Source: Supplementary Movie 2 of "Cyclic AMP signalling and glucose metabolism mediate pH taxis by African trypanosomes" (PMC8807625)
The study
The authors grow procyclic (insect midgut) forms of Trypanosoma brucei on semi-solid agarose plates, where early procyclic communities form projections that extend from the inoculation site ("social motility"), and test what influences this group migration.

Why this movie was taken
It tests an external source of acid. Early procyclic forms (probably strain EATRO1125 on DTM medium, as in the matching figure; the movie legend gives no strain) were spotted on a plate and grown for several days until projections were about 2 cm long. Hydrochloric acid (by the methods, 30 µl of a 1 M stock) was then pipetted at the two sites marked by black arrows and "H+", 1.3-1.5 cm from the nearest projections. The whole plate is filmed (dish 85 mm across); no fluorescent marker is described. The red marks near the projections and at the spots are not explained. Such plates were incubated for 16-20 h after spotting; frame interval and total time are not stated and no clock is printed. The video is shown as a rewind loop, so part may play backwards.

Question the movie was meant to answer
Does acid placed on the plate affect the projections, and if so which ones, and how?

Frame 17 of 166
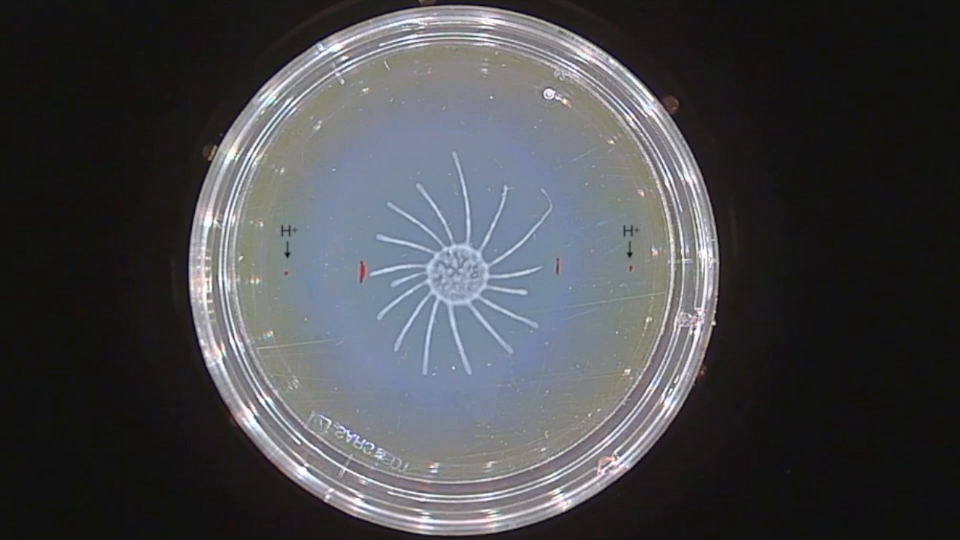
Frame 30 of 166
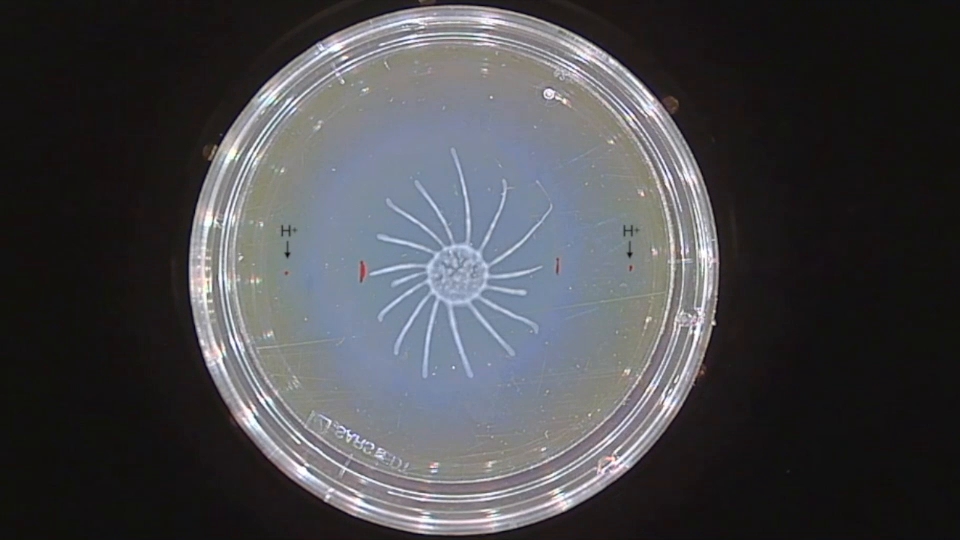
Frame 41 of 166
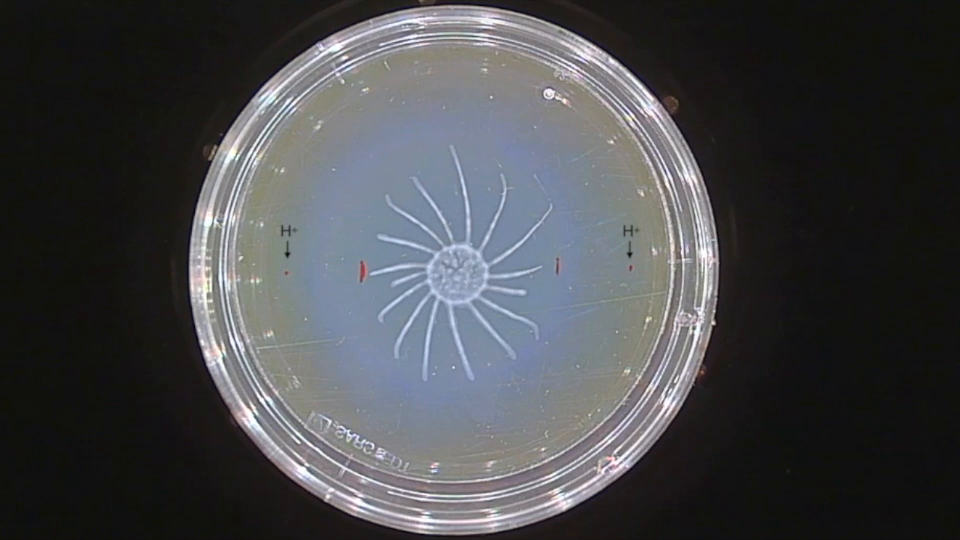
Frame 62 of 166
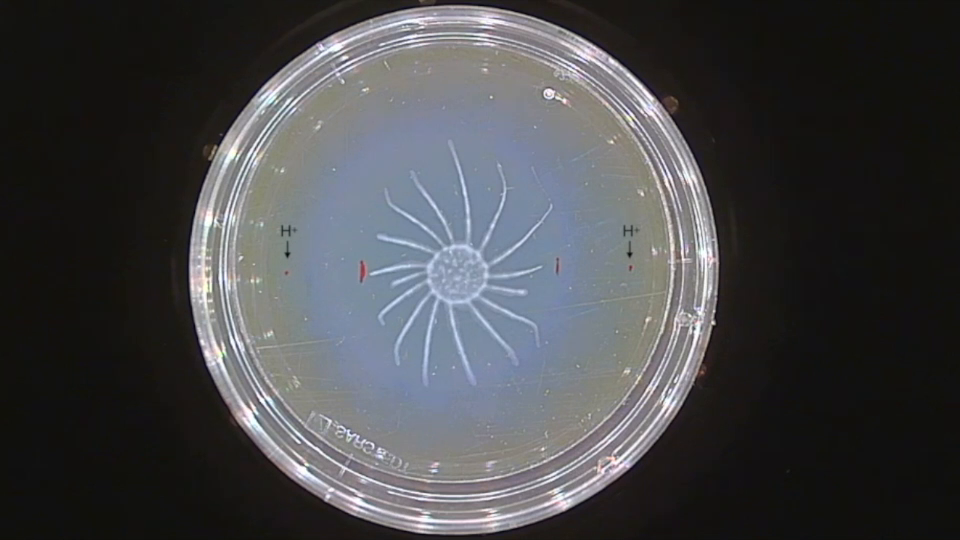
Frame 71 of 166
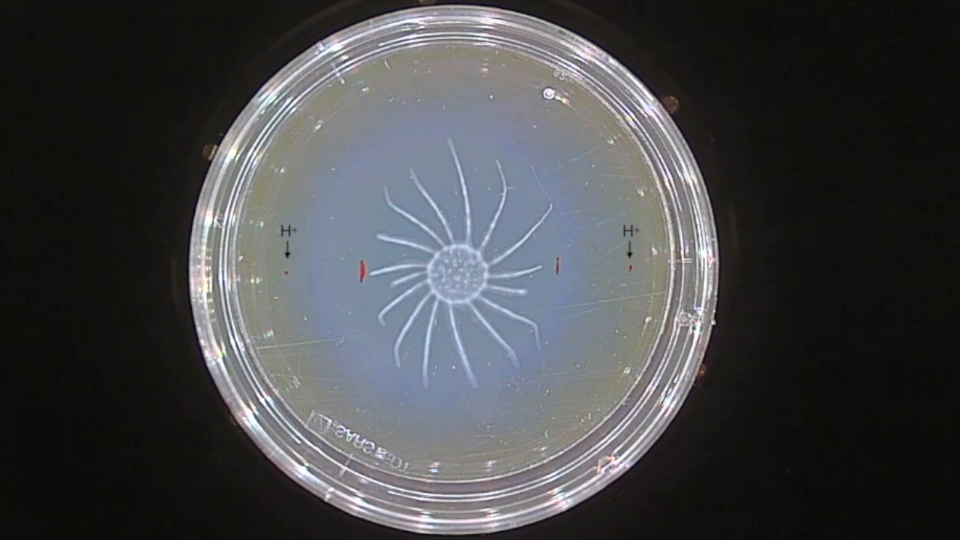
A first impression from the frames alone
Turned fronts run oblique to the acid and do not head straight down the presumed gradient. Seen: after turning, the fronts settle on nearly straight new headings. The curled arm runs almost tangentially around the acid site, and the hook lies between straight away from the acid and outward from the community. A front following only the acid gradient would turn back toward the community, and none does. Inference: the heading may be a compromise between two repellents, the added acid and something released by the community itself. Procyclic cells are known to excrete acidic end products, and known avoidance between communities (PMC2813273) fits a self-made repellent. Mechanical persistence of the column could also limit the turn. This links the experimental acid to the normal cue for outward migration.

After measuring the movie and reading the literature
Trypanosome columns turn from acid at slanted angles
On one plate, all six strongly turning finger-like columns of a trypanosome colony took headings between straight away from added acid and their earlier outward course, which fits the paper's own conclusion that acid repels them and self-made acid drives them outward, but the movie cannot tell self-made acid from simple persistence.

Early procyclic trypanosomes spread over agarose as thin columns. Here acid was spotted on both sides of one colony. The first reader saw turned columns take slanted headings and proposed a compromise between the added acid and a repellent made by the colony.

What cannot be settled comes first. pH was not imaged, and neither moving the spot nor buffering the plate can be tested from the film. The only test available to separate a self-made repellent from simple persistence came out level.

The film runs forward, rewinds and runs forward again; I measured the last run. Of 16 arms, 11 laid new track and 5, all facing the acid, stalled. All 6 strongly turning arms, and 9 of 11 moving arms, ended between straight away from the nearest acid and their earlier course. The slant is uneven. The curled arm is truly oblique, 62 degrees off acid-away, but the hook is only 15 degrees off, so one of the two named arms does nearly follow the expected gradient; it later swings 16 degrees outward. None of 11 turned back, yet fleeing the acid would carry the hook sideways past the colony, not into it. These angles withstand changes in measurement for 10 of 11 arms; the short WSW arm is uncertain by about 11 degrees.

If acid spreads 12-15 mm, acid alone misses the headings by over 50 degrees, and an added outward term with the colony's swirl reduces this to 12. The arm's own earlier direction does nearly as well, 13. Against the compromise, an unusually broad acid field from both spots alone reaches 21 degrees, and with spread left free a plain radial repellent adds almost nothing (23 versus 24). On the alkali plate 7 of 10 arms turn part way toward the source, one points at it and one overshoots; swirl and persistence tie at 10.8 degrees.

The source paper already supplies the biology. It measures acid gradients made by communities, shows added acid stopping or diverting columns, and concludes that self-generated gradients drive outward migration. Mutants lacking acid sensing also fail to spread normally. Figure 3b appears to show this plate, flipped. Older work reports diversion near other communities and attraction overriding mutual repulsion.

Verdict: partial, slanted turning is seen on one acid plate; its cause is untested here. Only the measured angles go beyond the paper, so interest is low.

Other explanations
1. Persistence of the column (or mechanical limits on turning) plus acid repulsion, about 0.35. For: fits as well (15-16 v 14-15 deg here; exact tie 10.8 v 10.8 in Movie 3). Against: the hook turned 73 deg and then swung 16 deg outward again, which persistence does not predict, though one arm only and fading acid could contribute.
2. Added acid only, from both spots, about 0.15. For: with a 36 mm spread it misses by just 21 deg, because the two spots together push arms toward the vertical midline, and it fits the curled arm to about 11 deg. Against: that needs D about 5.6e-9 m2/s over 16 h, fast for buffered gel (established knowledge, not measured), and 12-18 mm gives 49-55 deg. In Movie 3 source-only is 28.9 deg.
3. Self-made acid from neighbouring arms rather than the centre: a variant of the best explanation, not modelled.
4. Artefact of rewind, compression or box placement, under 0.03: heading s.d. at most 2 deg in 10 of 11 arms, and the community lift shows the same shapes.

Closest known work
Nearest: PMC8807625 (source, opened): the same experiment and the same two claims, added acid repels and self-made acid drives outward migration. Left as new: only the measured heading angles and their partial turning.
PMC2813273 (opened, passages): projections halt or divert near other communities and continue in parallel without crossing; no acid, signal unknown.
PMC7426175 (opened, passages): arms redirect to E. coli and cross one another, read as attraction overriding mutual repulsion; also clockwise arm curvature. Competing cues, but an attractant and no heading sum.
PMC13489481 (opened, passages): agent model combining persistent walk with auto-chemotactic alignment makes fingers; no external source in the passages read.
PMC11653114, PMC4794234: search listings only, not opened.

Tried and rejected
Nearest-spot acid direction alone, replaced by a two-spot field. Plain radial as outward term: 11 of 11 arms already point 5-17 deg off radial in the same sense, and with spread free it improves acid-only by just 1 deg. Movie 3 as a discriminator: tie. Plate colour as a pH map: not used, HCl leaves no readable halo in this movie. Not modelled: dish-wall reflection, fading of acid with time, arm-by-arm self-acid. Boxes were first placed by eye, then jittered. An earlier draft gave 15 arms and 8 of 10 for Movie 3; the correct counts are 16 and 7 of 10.

